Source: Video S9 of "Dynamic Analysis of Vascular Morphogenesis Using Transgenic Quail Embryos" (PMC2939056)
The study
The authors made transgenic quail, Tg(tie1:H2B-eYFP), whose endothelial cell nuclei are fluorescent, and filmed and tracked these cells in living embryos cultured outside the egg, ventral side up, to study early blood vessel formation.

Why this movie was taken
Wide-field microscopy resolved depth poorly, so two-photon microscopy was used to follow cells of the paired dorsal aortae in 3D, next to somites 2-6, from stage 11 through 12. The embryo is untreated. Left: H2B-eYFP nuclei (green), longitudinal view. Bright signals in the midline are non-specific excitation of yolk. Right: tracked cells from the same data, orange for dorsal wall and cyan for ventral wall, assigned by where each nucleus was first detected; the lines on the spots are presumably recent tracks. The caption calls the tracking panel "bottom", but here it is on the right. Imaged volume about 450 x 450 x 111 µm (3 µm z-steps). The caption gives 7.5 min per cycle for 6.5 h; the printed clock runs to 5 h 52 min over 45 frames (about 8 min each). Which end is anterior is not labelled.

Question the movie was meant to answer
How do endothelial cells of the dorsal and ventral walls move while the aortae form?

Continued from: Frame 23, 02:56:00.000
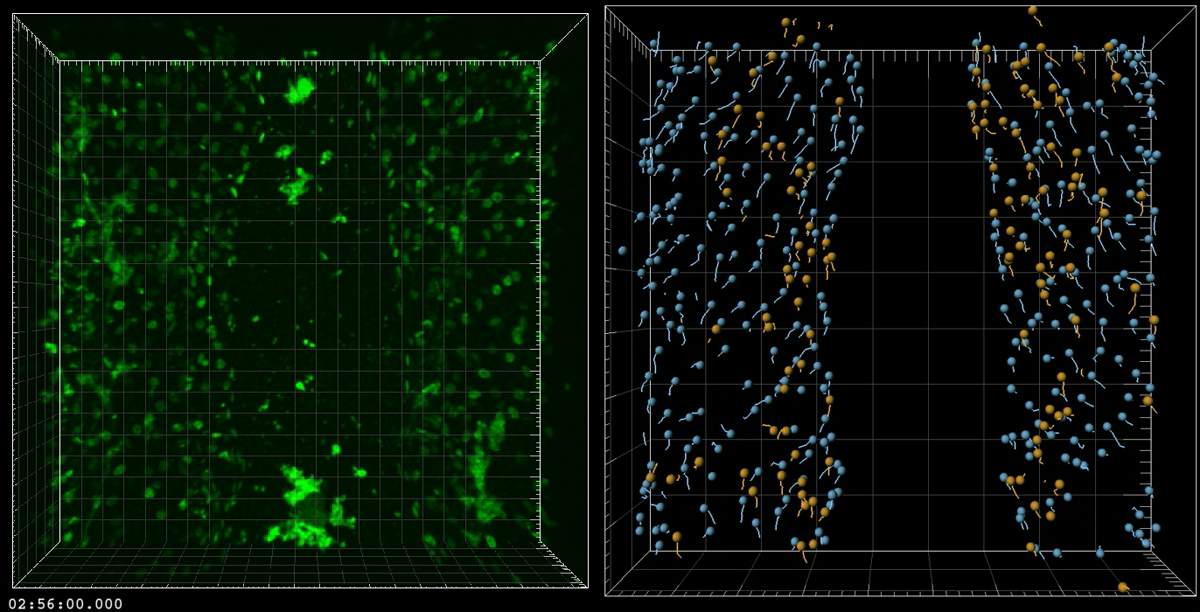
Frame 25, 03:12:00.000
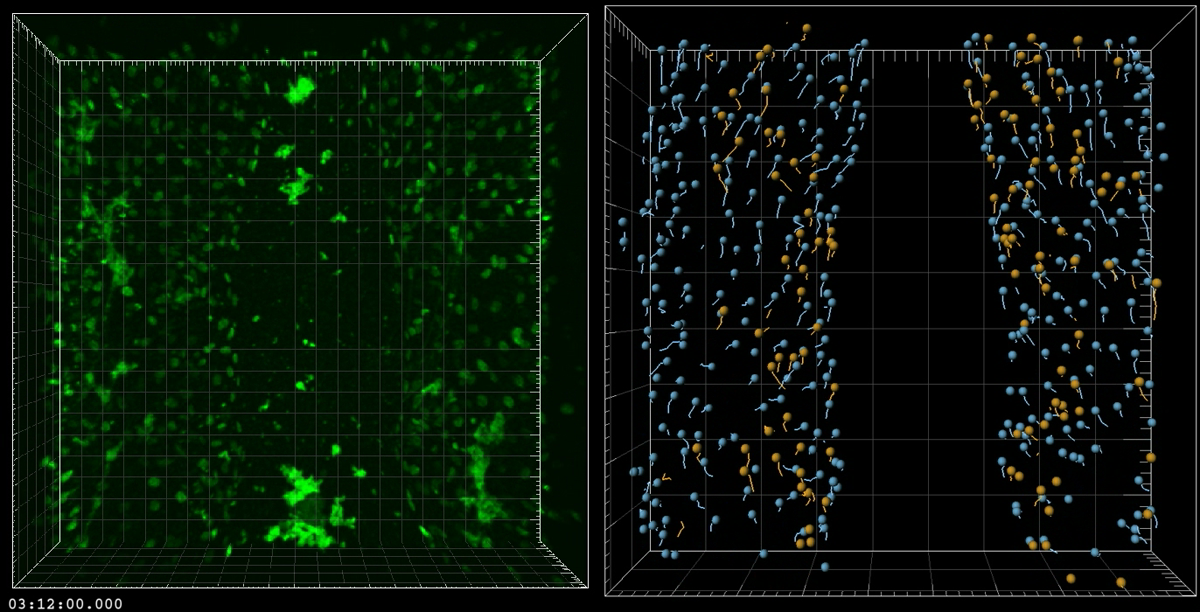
The right-hand aorta's dorsal wall is compacting at its medial margin while its outer cells speed ahead. Next to the edge, a dorsal-wall cell nearly stalls as others close up behind it, one also shifting about 7 µm medially, so a group that spanned about 24 µm now spans about 14 µm. Stronger adhesion or local crowding could each do this, and the cells may still differ in depth. Most edge cells of both walls advance about 8–16 µm in 16 minutes, their usual pace. A far-lateral dorsal cell covers about 33 µm, mostly in the second half. That lateral-to-medial difference matches the one seen earlier on the left, and would fit drag or tighter contact at the edge.

On the left, ventral-wall cells near the narrow end climb 10–16 µm diagonally along the bulging border, the front ones moving farther. Border-following thus persists. The midline stays clear. This view does not resolve whether cells pass between walls at the border, where the two layers overlap.

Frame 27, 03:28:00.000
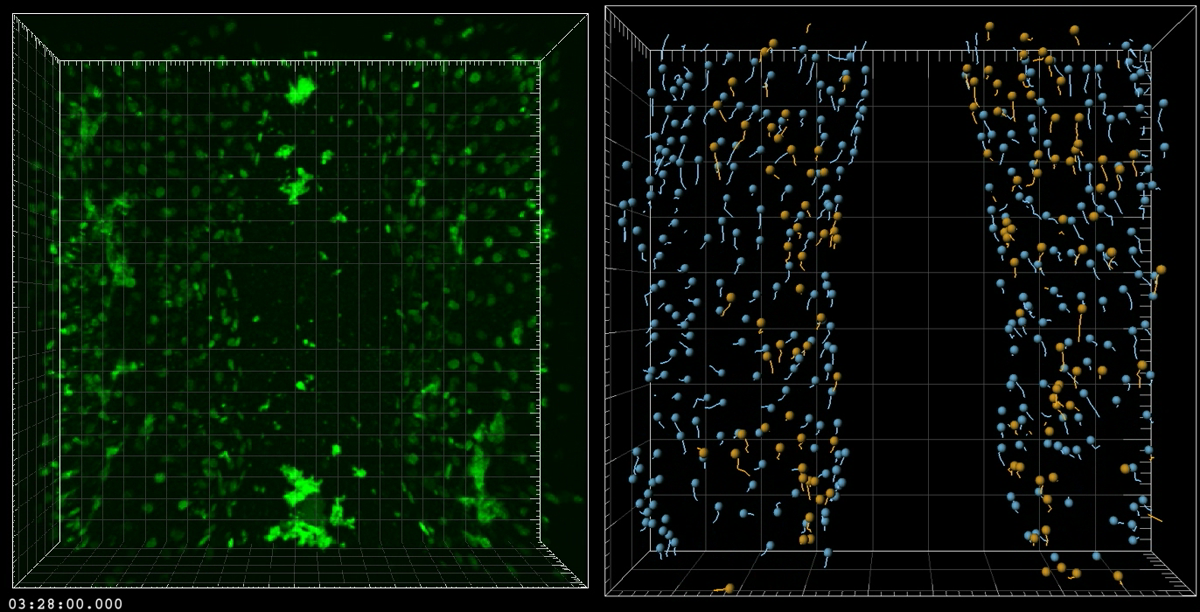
The right-hand aorta's wall cells are now rearranging into lengthwise files. Midway along it, two ventral-wall cells that lay side by side about 11 µm apart become nearly in line, as the outer one moves roughly 14 µm medially and forward past its neighbour. Such mediolateral intercalation could narrow and lengthen the vessel. Nearby, four dorsal-wall cells draw into a tighter column, one shifting about 9 µm medially, so dorsal cells also converge locally.

The compacted dorsal group at this edge stays about 14 µm long and advances only 5–8 µm together, which supports adhesion or crowding there. Farther out, two dorsal cells cover 20–22 µm lengthwise. Nearly every cell, in both walls and both aortae, covers about twice as much in the first half of the interval as in the second. So uniform a drop, in cell-to-cell differences as well as in shared flow, probably means unevenly spaced frames rather than a biological pause.

On the left, a ventral edge cell stalls and its follower closes from about 15 to 9 µm. The midline stays clear.

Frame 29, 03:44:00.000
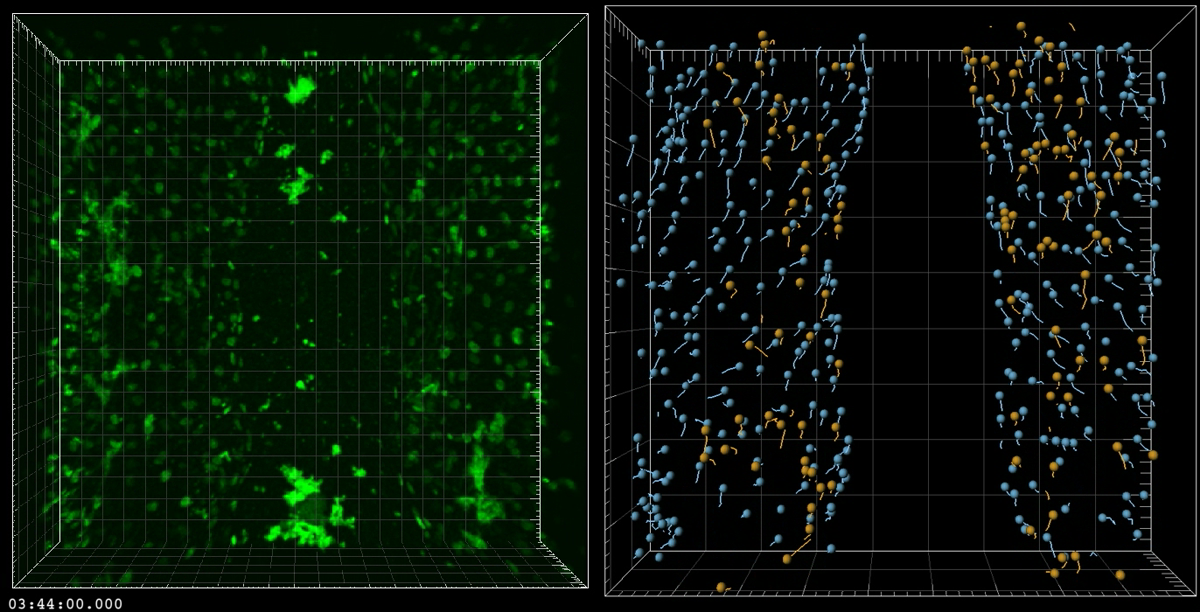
The right-hand aorta's outer dorsal cells stay faster than its medial edge. The compacted dorsal group advances about 9–12 µm in 16 minutes, and still spans about 13 µm, so its cells probably remain coupled. One dorsal cell farther out covers about 30 µm lengthwise and two others about 20 µm. Speeds differ this much between neighbours within one wall, so tissue flow alone is unlikely to carry them.

Rearrangement is local. Along this edge, one ventral-wall cell advances about 21 µm and halves its distance to a slower cell ahead, to about 11 µm. Toward the wide end, four ventral cells keep their transverse row and spacing, shifting only about 4–7 µm, so intercalation is not uniform.

Wall-on-wall shear persists in both aortae: single dorsal cells slip about 12–17 µm laterally amid medially slanting ventral tracks. On the left, several of these lie near the narrow end, where the typical dorsal cell now shifts about 4 µm outward. One wide-end dorsal track on that side jumps backward about 20 µm, possibly a linking error. The midline stays clear.

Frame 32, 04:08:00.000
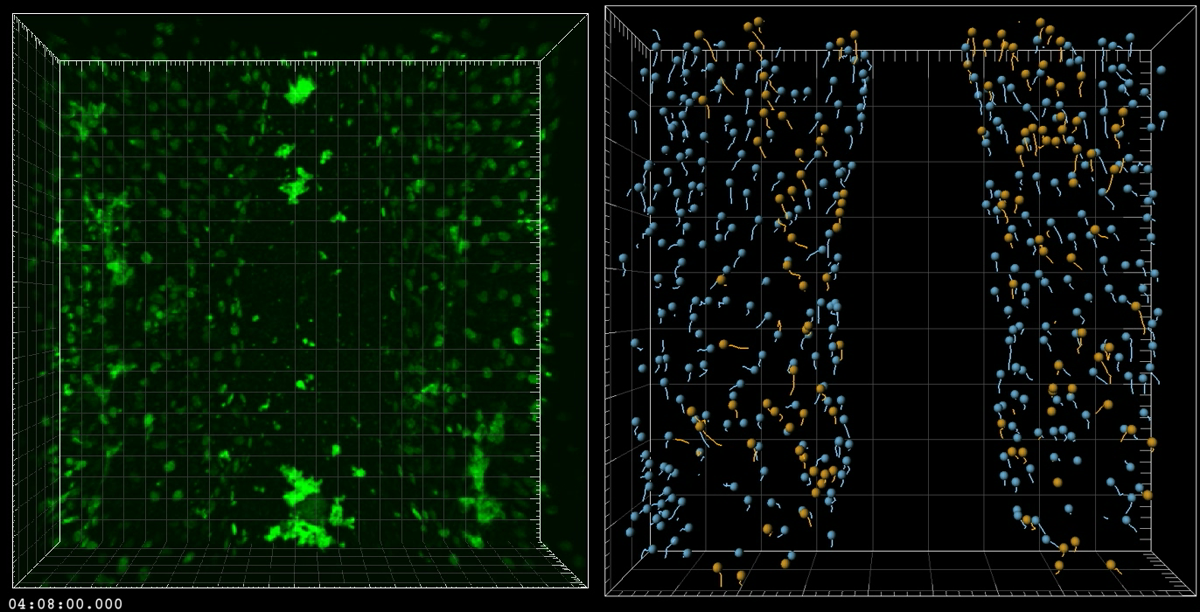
The left-hand aorta's dorsal wall begins to shift outward as a group. About half of its tracked dorsal cells move laterally in these 24 minutes, most of them near the narrow end, where the typical dorsal cell goes about 6 µm outward while advancing, and one midway slips about 20 µm almost straight laterally. Ventral-wall neighbours keep slanting medially, so the walls now shear over a whole stretch of vessel rather than at single cells. Outward drag on the roof, or cells circulating over the tube, could each do this. The right-hand dorsal wall shows no such net shift.

Dorsal contacts also change. The right-hand medial group advances about 14 µm, but its outermost cell separates from a neighbour (about 8 to 13 µm) and a fourth track is no longer distinct, which weakens the idea of lasting coupling. On the left, near the wide end, trailing dorsal cells close up, so a scattered medial group spanning about 60 µm now spans nearer 40 µm, although crowding makes identities uncertain.

On the right, the outer dorsal cell that ran fast lengthwise turns medially, then nearly stalls. The wide-end ventral row there still keeps its spacing, and the midline stays clear.

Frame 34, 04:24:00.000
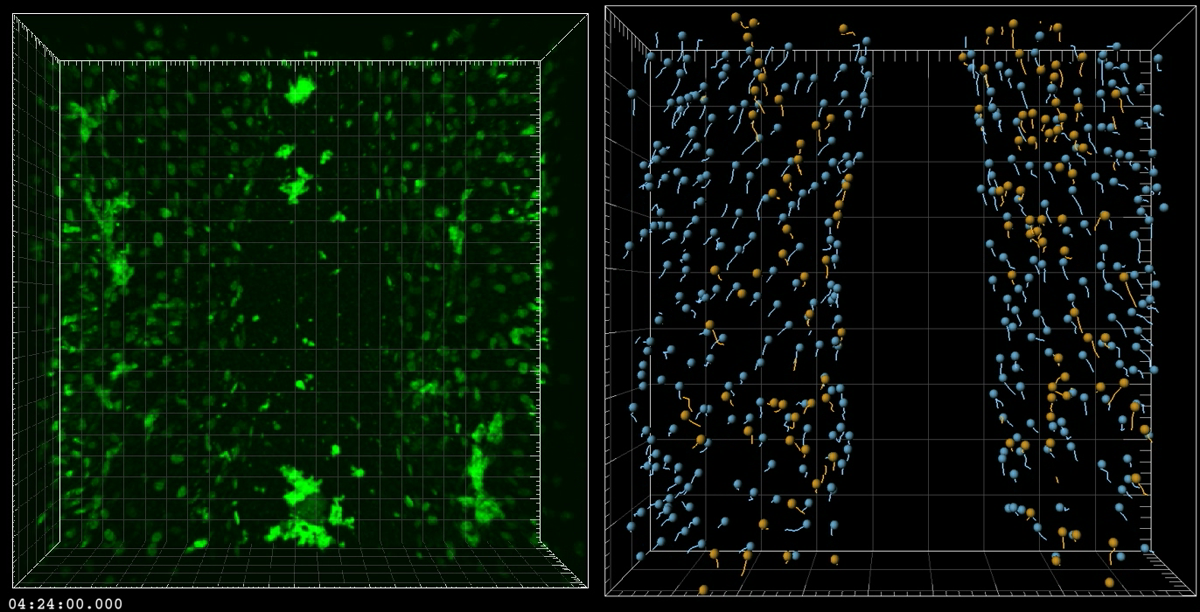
Dorsal-wall contacts keep turning over in both aortae. On the left, the cluster near the wide end no longer stands out, so last interval's gathering was transient, although ended tracks may exaggerate its loss. Toward the narrow end, the dorsal medial-edge file splits: its two leaders advance about 15 µm in 16 minutes while the third covers 7 µm and nearly stalls in the second half, doubling the gap to about 18 µm. Edge cells probably do not pull one another along as a tightly coupled chain.

The right-hand aorta shows a denser dorsal group midway, but several members have little or no track and are probably newly detected rather than arriving. Nearby, two dorsal cells move about 20 µm forward and medially, while another slips about 24 µm forward and laterally, which one uniform flow cannot explain.

The wide-end ventral row also begins to loosen, as its innermost cell moves about 11 µm forward and medially away from slower neighbours. The midline stays clear.

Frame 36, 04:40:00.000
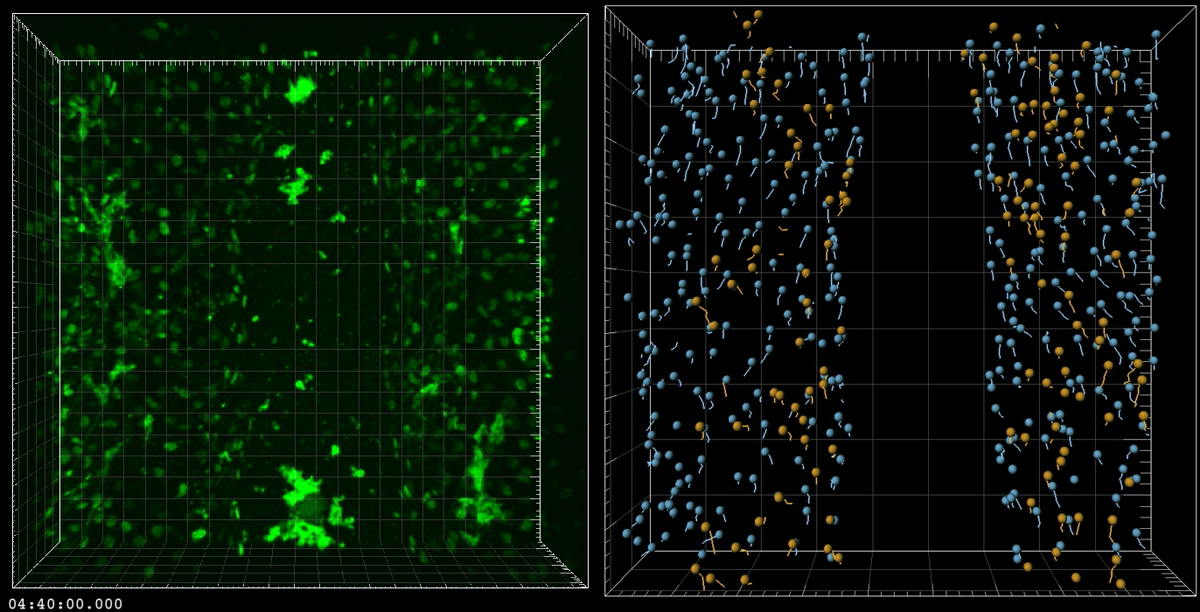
Ventral convergence weakens in both aortae, most of all on the left. The typical left-hand ventral-wall cell shifts only about 1 µm medially in 16 minutes, against about 5 µm just before, and its track now runs nearly along the vessel; on the right the medial shift roughly halves. Lengthwise travel continues at its usual pace, so convergence and axial streaming can vary separately. Varying traction, or a slower medial movement of the tissue beneath, could each cause this.

The right-hand aorta's dorsal wall is spreading unevenly. Toward the wide end, three lateral dorsal-wall cells cover about 20–26 µm forward and outward, whereas three near mid-width shift only 3–6 µm. Farther forward, another outer dorsal cell advances about 20 µm but slants medially, so heading varies along the vessel. On the left, about four in ten dorsal cells still drift outward.

Several dorsal cells in the right-hand aorta first appear without tracks, so recruitment, reporter brightening or late detection cannot be separated. At the wide end, three cells of the ventral row stay within about 11 µm while the outer one advances 16 µm past its inner neighbours, tilting the row lengthwise, which looks like local intercalation. The midline stays clear.

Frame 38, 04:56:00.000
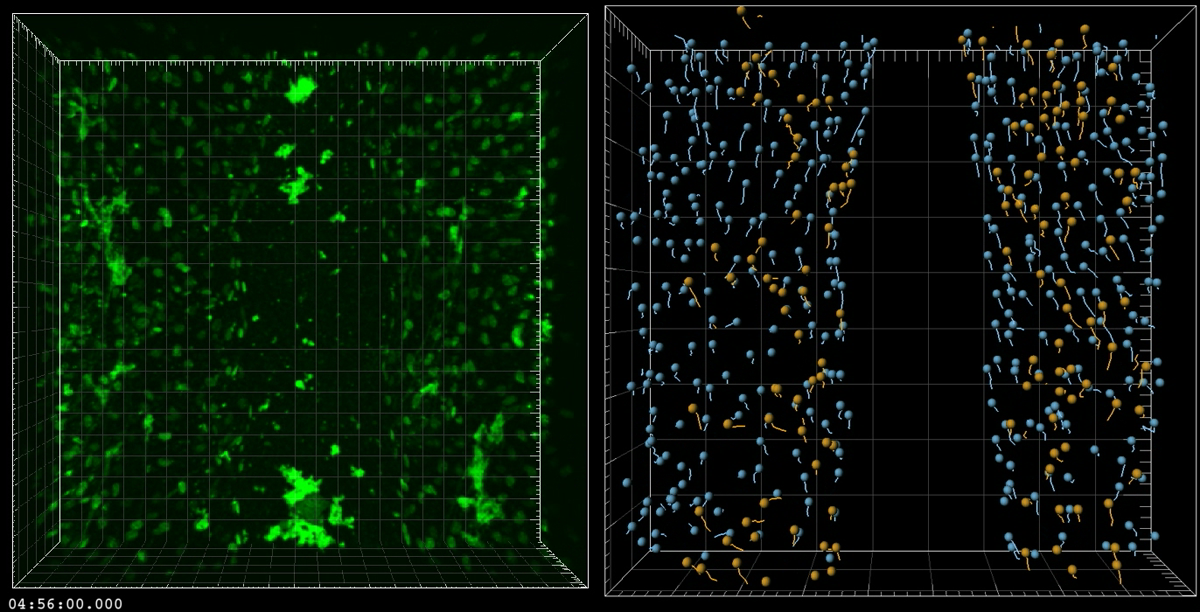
Ventral convergence stays weak in the left-hand aorta, where the typical ventral-wall cell gains under 2 µm medially in 16 minutes, and is reduced on the right. The left-hand dorsal wall keeps moving the other way: about four in ten of its cells drift outward, now mainly toward the wide end, where the typical dorsal cell shifts about 6 µm laterally. The walls therefore still shear there, chiefly through the dorsal layer.

Most cells in both walls and both aortae make about two-thirds of their advance in the first 8 minutes. Shared flow and cell-to-cell differences shrink together, so this probably reflects uneven frame spacing rather than a halt in the tissue.

Local differences persist. Midway along the right-hand aorta, several outer dorsal-wall cells advance about 13–18 µm, some slanting medially like ventral cells nearby, while a few dorsal cells at mid-width shift less than about 8 µm; here the outer dorsal wall partly converges too. At the left-hand border near the narrow end, the leading ventral cell climbs about 19 µm along the bulge while its follower covers about 6 µm, so their gap doubles to about 20 µm. Independent cell motility or unequal adhesion probably contributes. The midline stays clear.

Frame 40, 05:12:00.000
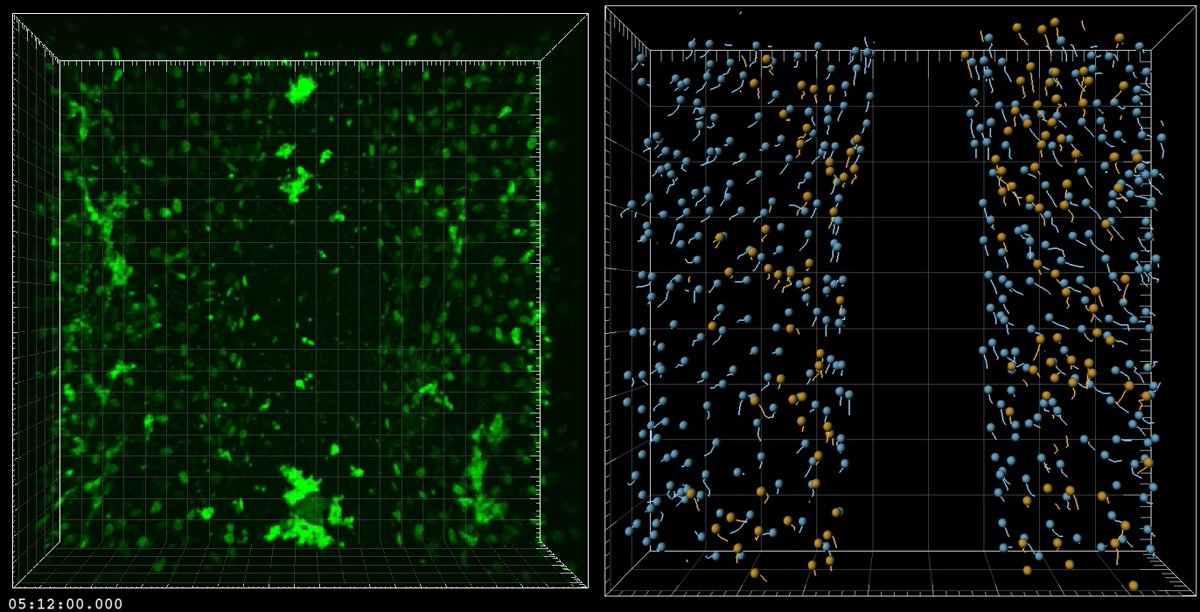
Ventral convergence returns strongly in both aortae. The typical ventral-wall cell now moves about 6–7 µm medially in 16 minutes, several times its recent shift on the left and more than twice it on the right, while advancing as before. The lull was therefore temporary. Midway along the right-hand aorta, one mid-width ventral cell travels about 20 µm mostly medially, and many others gain 11–17 µm. Medial-edge ventral cells there advance about 10–17 µm and mostly creep about 1–7 µm medially. The border thus yields slightly, perhaps because cells press in from behind, although the midline remains clear.

Nearer the narrow end, dorsal cells gather at the margin: one covers about 18 µm and closes on a leader that covers 12 µm, cutting their gap from about 18 to 12 µm.

Dorsal paths still differ. One inner cell advances about 19 µm while its outer neighbour manages 6 µm, so outer cells are not always faster and individual motility probably contributes. On the left, most edge dorsal cells advance about 8–14 µm. This view does not resolve whether cells at the margin pass between walls.

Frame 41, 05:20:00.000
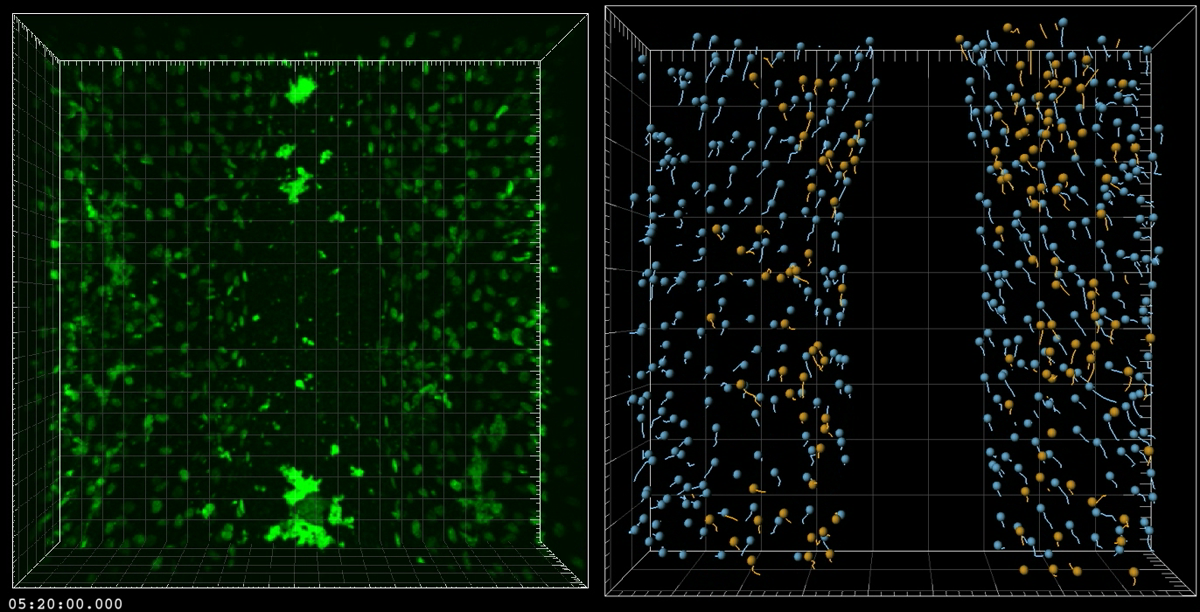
Endothelial cells of both aortae go farther in this 8-minute step than in the last, by about a quarter to two-fifths in every wall. On the right, medial-edge ventral cells advance about 7–15 µm and mostly shift 2–5 µm medially, and most dorsal cells midway cover 7–17 µm. Because the gain is shared by both walls and both vessels, a longer gap between frames may explain it better than faster cells. The midline yolk deposits stay put, so whole-field drift is unlikely. Tissue flow probably carries both layers, with cell motility adding to it, and the right-hand border again yields slightly.

Within that flow, dorsal cells on the right converge lengthwise. Three in an outer column close their gaps from about 15 and 22 µm to 11 and 19 µm, and the marginal group near the narrow end tightens as trailing cells catch up. Two others slip outward while ventral neighbours slant medially, so local shear persists. On the left, nearly half the dorsal cells again drift outward.

Left-hand edge cells move about 4–6 µm toward the wide end but 7–11 µm midway. This gradient would lengthen that margin, through stretching or active rearrangement. The midline stays clear.

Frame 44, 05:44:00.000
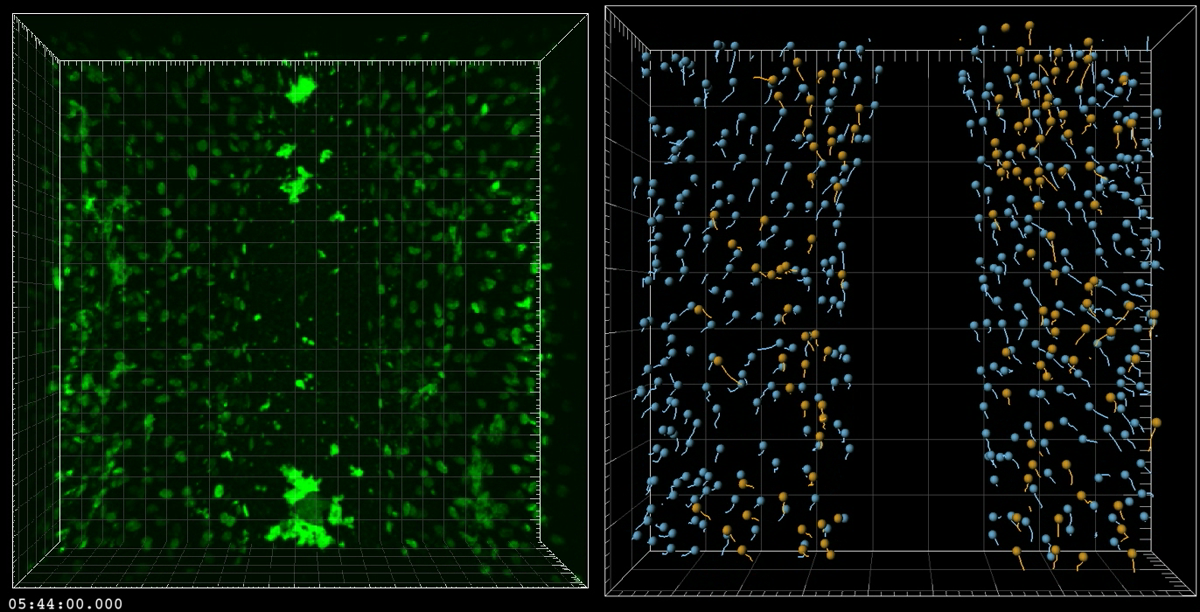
The left-hand aorta's dorsal wall goes on shifting outward, and the shift now includes whole rows. Outer dorsal-wall cells along much of its length move about 8–12 µm laterally and somewhat forward in 24 minutes, and one covers nearly 30 µm. Midway, a transverse row of dorsal cells shifts outward about 8–11 µm with its spacing largely kept. Ventral-wall neighbours still advance or slant medially, so the shear is shared by many cells, probably through local coupling or tissue drag, with individual motility adding to the fastest.

Medial dorsal cells mostly do not join the shift: the edge file toward the wide end moves about 7–11 µm, nearly lengthwise. If the medial margin stays put while outer cells move away, the dorsal wall would thin and extend over the converging ventral sheet. The tracked dorsal band does not become wider here, however, since outer tracks end as cells move outward.

Two of the three steps are short for every wall in both aortae, so the small totals probably reflect frame spacing rather than a slower edge. The midline stays clear.

